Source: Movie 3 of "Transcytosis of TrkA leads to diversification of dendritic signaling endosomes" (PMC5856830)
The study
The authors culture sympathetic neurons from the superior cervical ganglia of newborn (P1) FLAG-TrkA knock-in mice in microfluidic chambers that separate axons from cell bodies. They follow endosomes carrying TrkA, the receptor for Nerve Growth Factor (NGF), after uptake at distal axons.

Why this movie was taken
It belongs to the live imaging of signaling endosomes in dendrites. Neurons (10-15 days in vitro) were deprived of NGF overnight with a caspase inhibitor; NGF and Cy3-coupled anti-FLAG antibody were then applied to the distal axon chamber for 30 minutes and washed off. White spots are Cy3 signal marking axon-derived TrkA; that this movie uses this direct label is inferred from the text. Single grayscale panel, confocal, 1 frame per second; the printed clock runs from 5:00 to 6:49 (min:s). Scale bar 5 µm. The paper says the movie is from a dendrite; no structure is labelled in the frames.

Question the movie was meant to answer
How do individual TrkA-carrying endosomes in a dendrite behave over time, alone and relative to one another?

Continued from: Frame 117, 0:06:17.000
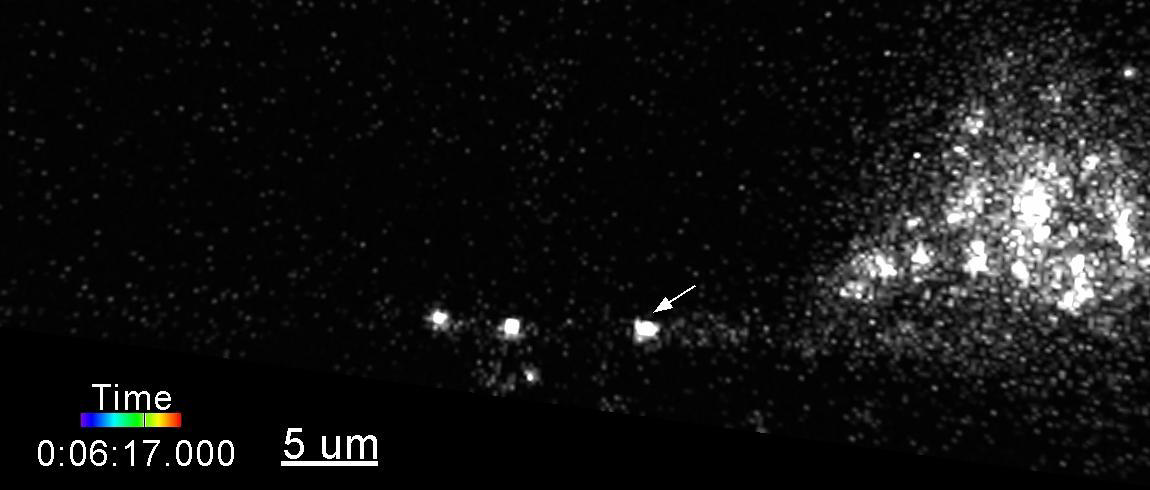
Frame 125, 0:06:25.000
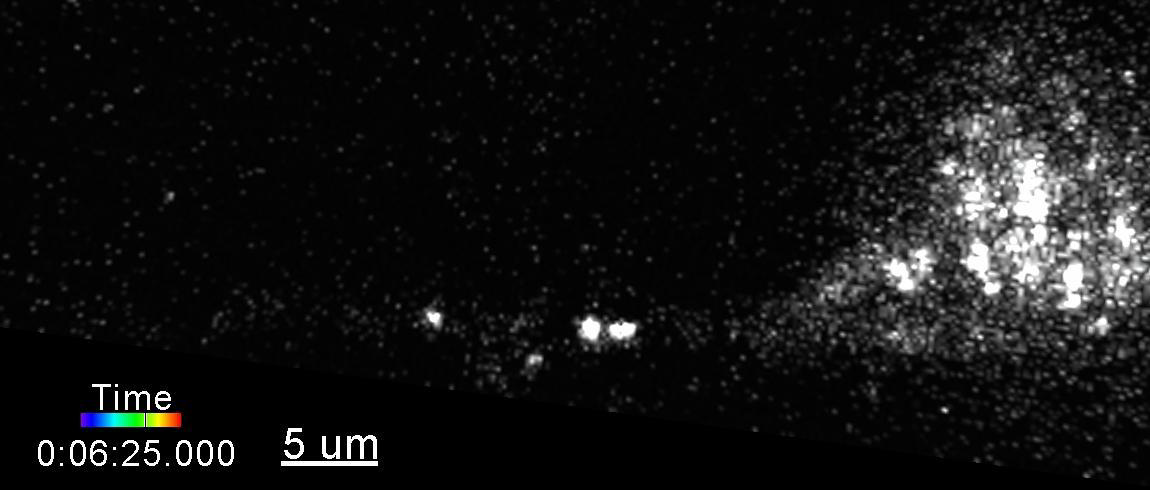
The lull ends as the departing TrkA carrier restarts and closes in on the marked cluster, which moves outward to meet it. The carrier holds still until 6:20, then accelerates toward the soma from about 0.7 to 1.3 µm/s, covering some 4 µm by 6:25. This resembles motors re-engaging microtubules after a pause. Over the eight seconds the cluster shifts about 1.2 µm outward, mostly after 6:22, extending its earlier small outward step. Opposite movements in one dendrite fit mixed-polarity microtubules and rule out shared drift. Their centres are now about 1.6 µm apart, so they are close but not merged. The cluster alternates between two-lobed and compact shapes, so its members remain at least partly distinct.

The former outer partner barely moves and looks no brighter. The crossing neurite falls almost silent on the side from which carriers had been approaching. The punctum that has sat 2–3 µm beyond the row since the movie began creeps under 1 µm closer; it is a long-term resident there, which suggests a second stable holding site, outside this dendrite. Somatic clusters rearrange around the persistent core.

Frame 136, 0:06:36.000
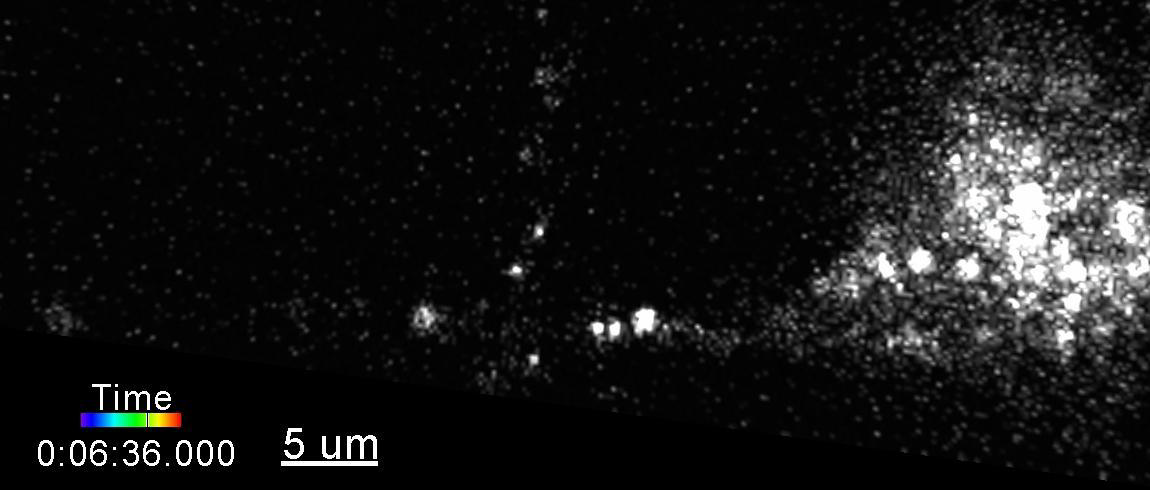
The inbound TrkA carrier meets the marked cluster and probably passes it, so even this close contact is reversible. The two form one compact bright spot at 6:27. By 6:29 they part again, now with the brighter endosome nearer the soma and dimmer signal behind it. The dim part is two-lobed at 6:31 and two separate puncta about 0.9 µm apart by 6:36, much like the original cluster. Overtaking on a neighbouring microtubule explains this reversed order most simply; fusion followed by unequal fission, with receptor exchange, remains possible. The bright endosome then slows and stops about 1.6 µm beyond the nearest punctum, so passing did not launch a sustained run.

Farther out, a faint TrkA carrier probably runs inward at about 2 µm/s from 6:31, reaching the stationary outer endosome by 6:36. That endosome looks broader and more diffuse, consistent with overlap or defocus. On the crossing neurite, several carriers advance toward the row at 1.5–2.5 µm/s in a loose train, suggesting a shared direction of transport there.

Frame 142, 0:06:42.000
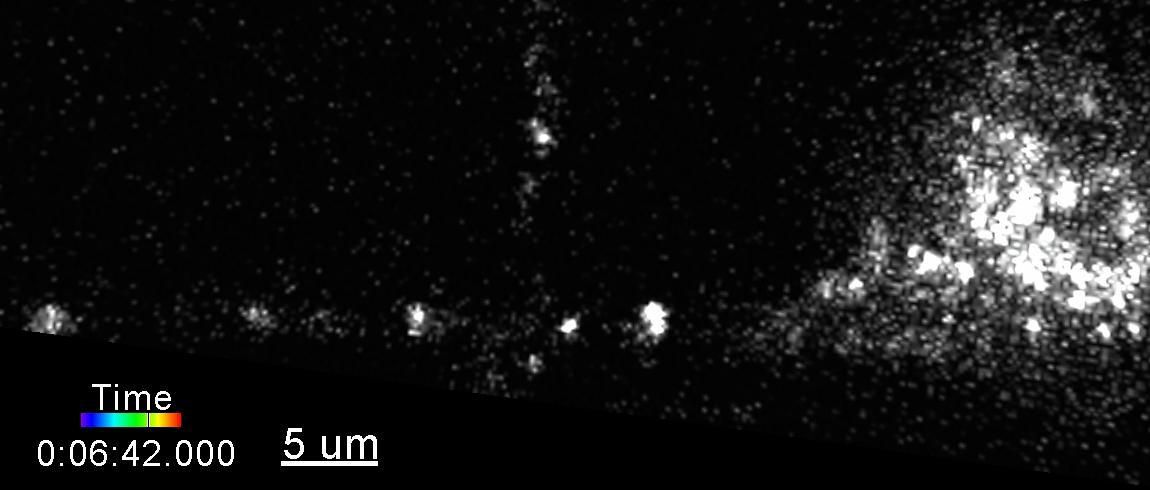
The TrkA cluster swaps partners: its two outer members part in opposite directions, and one probably rejoins the bright endosome that had just passed them. The pair closes up at 6:37. By 6:38 one punctum lies about 0.8 µm farther from the soma, while a shoulder appears on the bright endosome's outer side. The bright spot then stays two-lobed and creeps about 0.5 µm inward. The outer punctum pauses until 6:40 and moves outward again, leaving a gap of roughly 4.5 µm. Opposing motors on separate carriers explain this best, and repeated partner changes favour reversible tethering or shared stalling; fusion of the new pair remains possible.

From farther out, several faint carriers probably head toward the soma. One appears to reach the stationary endosome by 6:39, another slows short of it after covering several micrometres, and a third enters the distal dendrite at about 0.9 µm/s. Supply thus continues while that endosome stays fixed. On the crossing neurite, another TrkA carrier accelerates toward the row from about 2.4 to 3.6 µm/s.

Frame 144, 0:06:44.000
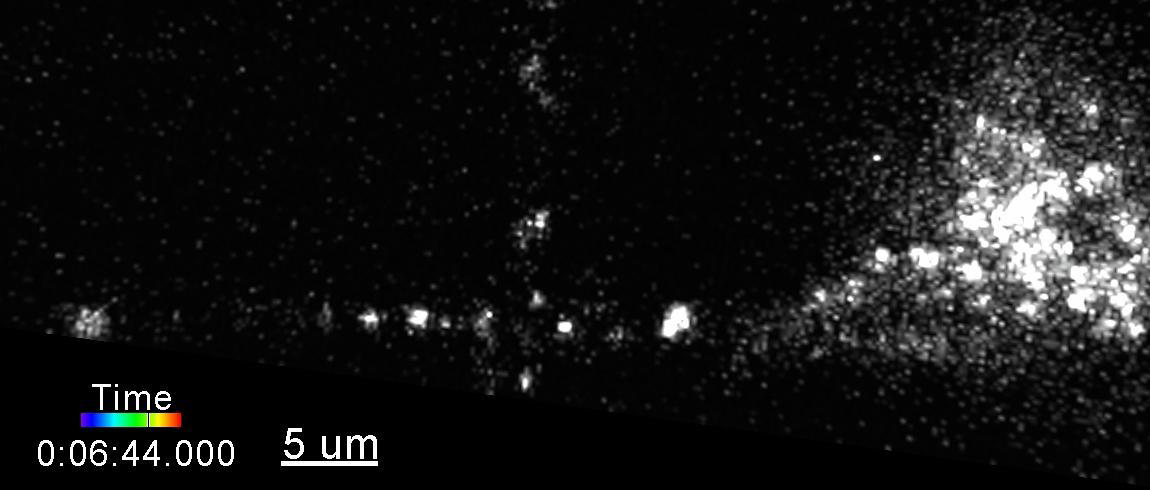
The bright endosome and its new partner now travel toward the soma together, so the partner swap has produced a pair that can move as a unit. They barely move until 6:43, then advance about 1 µm in the next second, still two-lobed but with the lobes rearranged. Joint movement with visible lobes suggests tethering or shared motors rather than complete fusion. The outer punctum that left them stays put, and the gap widens to nearly 6 µm.

Farther out, TrkA carriers keep heading inward. Two faint ones probably advance at roughly 1–2 µm/s; the leader slows and looks more compact about 2.5 µm short of the stationary endosome. Beyond that endosome, dim signal moves inward at about 1 µm/s and a small punctum appears close by, from a carrier passing or splitting off. The farthest patch also moves inward, slowing from about 1.5 to 0.6 µm/s.

On the crossing neurite, a carrier accelerates toward the row from about 1.8 to 2.8 µm/s. The long-resident punctum beyond the row moves about 1 µm farther away after 6:43, so even that held endosome can be shifted.

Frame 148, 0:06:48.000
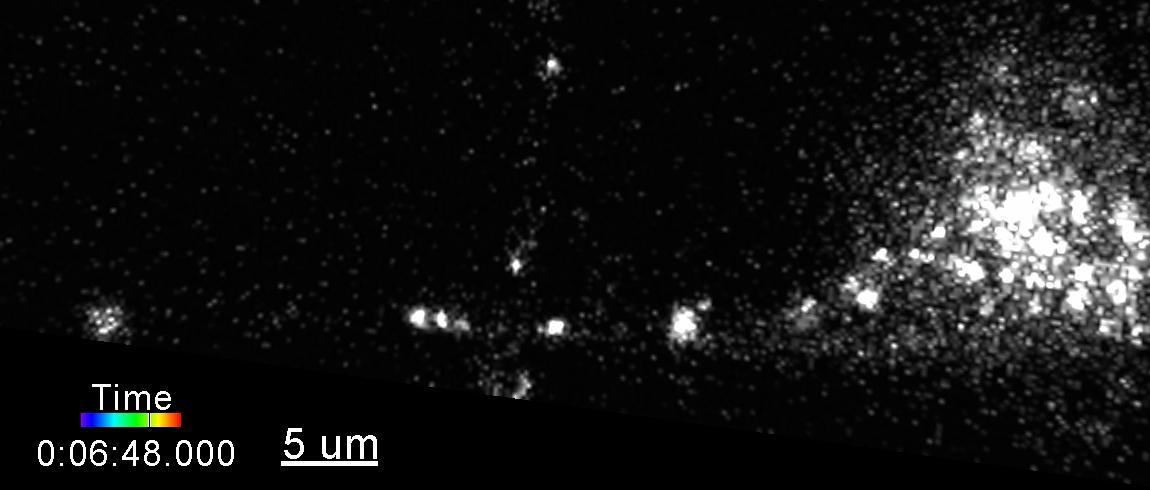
The stationary outer endosome receives another TrkA carrier and releases one, while the inner pair's run stalls. The inbound leader covers the gap at about 1.7 µm/s, and by 6:46 the two form one bright spot with a dim outer shoulder, probably the faint carrier following behind. By 6:47 a punctum stands about 1.4 µm nearer the soma, and by 6:48 a dimmer third lies beyond it. The original position stays occupied, so carriers passing a tethered endosome fit best, though fusion and fission could also produce this.

The inner pair advances only about 0.4 µm and stays irregular, so its joint run was brief. A small punctum appears just to its somal side at 6:48, by splitting or arrival in focus. The partner left behind drifts about 0.5 µm outward.

On the crossing neurite, one TrkA carrier approaches the row at 2–3 µm/s, while another moves away at about 2.5 µm/s. They probably pass each other around 6:46 without visibly stopping, so a meeting need not end in a pause.

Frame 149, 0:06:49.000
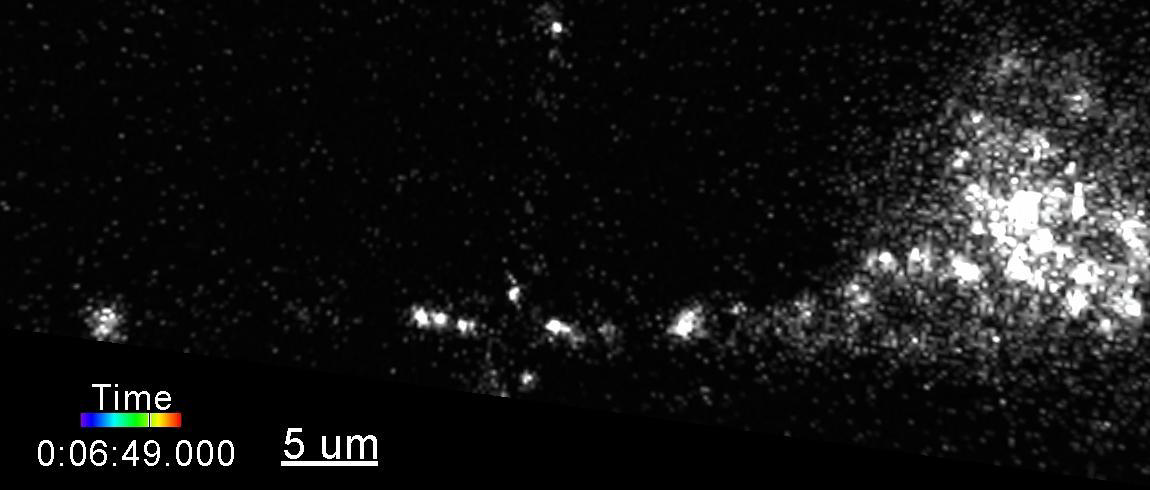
The three TrkA endosomes at the outer meeting site hold their places about 1.0–1.3 µm apart. The innermost, dim a second ago, is now compact and bright, so it is probably a true separate carrier that has come into focus. The farthest patch has stopped. Nearer the soma, the partner left behind gains a lobe about 1 µm to its somal side, by splitting or arrival of a faint carrier, while the inner pair stays stalled. The small punctum beside that pair is gone, either transported away or out of focus.

On the crossing neurite, the TrkA carrier nearing the row slows to about 1.5 µm/s and lies roughly 1.5 µm short, while the other continues away at about 2 µm/s.

The movie ends with short runs, long pauses and repeated partner changes. Reversible tethering or shared stalling fits best; brief fusion and fission with receptor exchange cannot be excluded with one label.

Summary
Sympathetic neurons internalise NGF-bound TrkA at axon tips, carry it to the soma and pass some into dendrites. Here Cy3 marks TrkA that entered at distal axons, seen in a crowded soma and a process that joins it; the movie's opening card calls it a dendrite. Each TrkA endosome alternates pauses with runs of roughly 1–2 µm/s, typical of microtubule motors, and neighbours move independently. Near the soma, two carriers meet and part (5:05–5:09), a third joins (5:14), and the cluster loosens and re-forms (5:21–5:32). Two others run inward as a pair, pass a stationary endosome and probably split, and the leader reaches the cluster (5:15–5:31). Farther out, a bright carrier meets the stationary endosome (5:52), slides across it (6:00) and leaves. After a lull (6:08–6:17), it runs inward while the cluster shifts outward. They merge optically at 6:27, separate by 6:29 and exchange neighbours by 6:42; the new pair moves about 1 µm together (6:43–6:44). At the end, three endosomes sit side by side at the outer site, while traffic continues in a probable crossing neurite.

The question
Partly answered. Alone, TrkA endosomes pause, run, restart and sometimes move oppositely to their neighbours. Together, they repeatedly meet, stay close for seconds to tens of seconds, then separate, change partners or briefly co-migrate. The clearest frames are 5:05–5:21, 5:52–6:08, 6:25–6:36 and 6:42–6:44. The authors' card calls these putative fusion events, and a companion movie shows putative fission. Stable fusion is not shown: lobes reappear, members part, and the outer pair (5:49–6:08) leave about as bright as they arrived, as passing predicts. The near-soma merger at 5:14 conserves total signal, which fits overlap as well as fusion. With one label, saturated signal and diffraction-limited resolution, tethering, shared stalling, close passing, and brief fusion followed by fission cannot be told apart. Identities after overlap are uncertain, and one dendrite cannot show how common this is.

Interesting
1. One outer position stays occupied throughout while carriers arrive, pass and leave (5:15–5:21, 5:40–5:44, 5:52–6:08, 6:46–6:49). It may be a docking site, perhaps near a synapse or microtubule end. Occupancy is fairly certain; the cause is a guess. Test: image TrkA with a postsynaptic marker and EB3, then depolymerise microtubules.

2. Most long runs head toward the soma, although one patch travels about 10 µm outward (5:13–5:36) and probably passes an inbound one. Dendritic TrkA may return to the soma. Moderate confidence in the bias in this short movie. Test: confirm MAP2, map microtubule polarity, photoactivate dendritic TrkA and inhibit dynein.

3. Crossing-neurite carriers reach 3–4 µm/s, faster than most dendritic runs. This suggests different motors or tracks, perhaps an axon. A few pause 2–3 µm short of the row, but others pause 7–12 µm away and some cross, so an obstacle at the crossing is only weakly supported. One punctum stays just beyond the row throughout. Test: label both neurites and their microtubules, and compare pausing at crossings with uncrossed stretches.

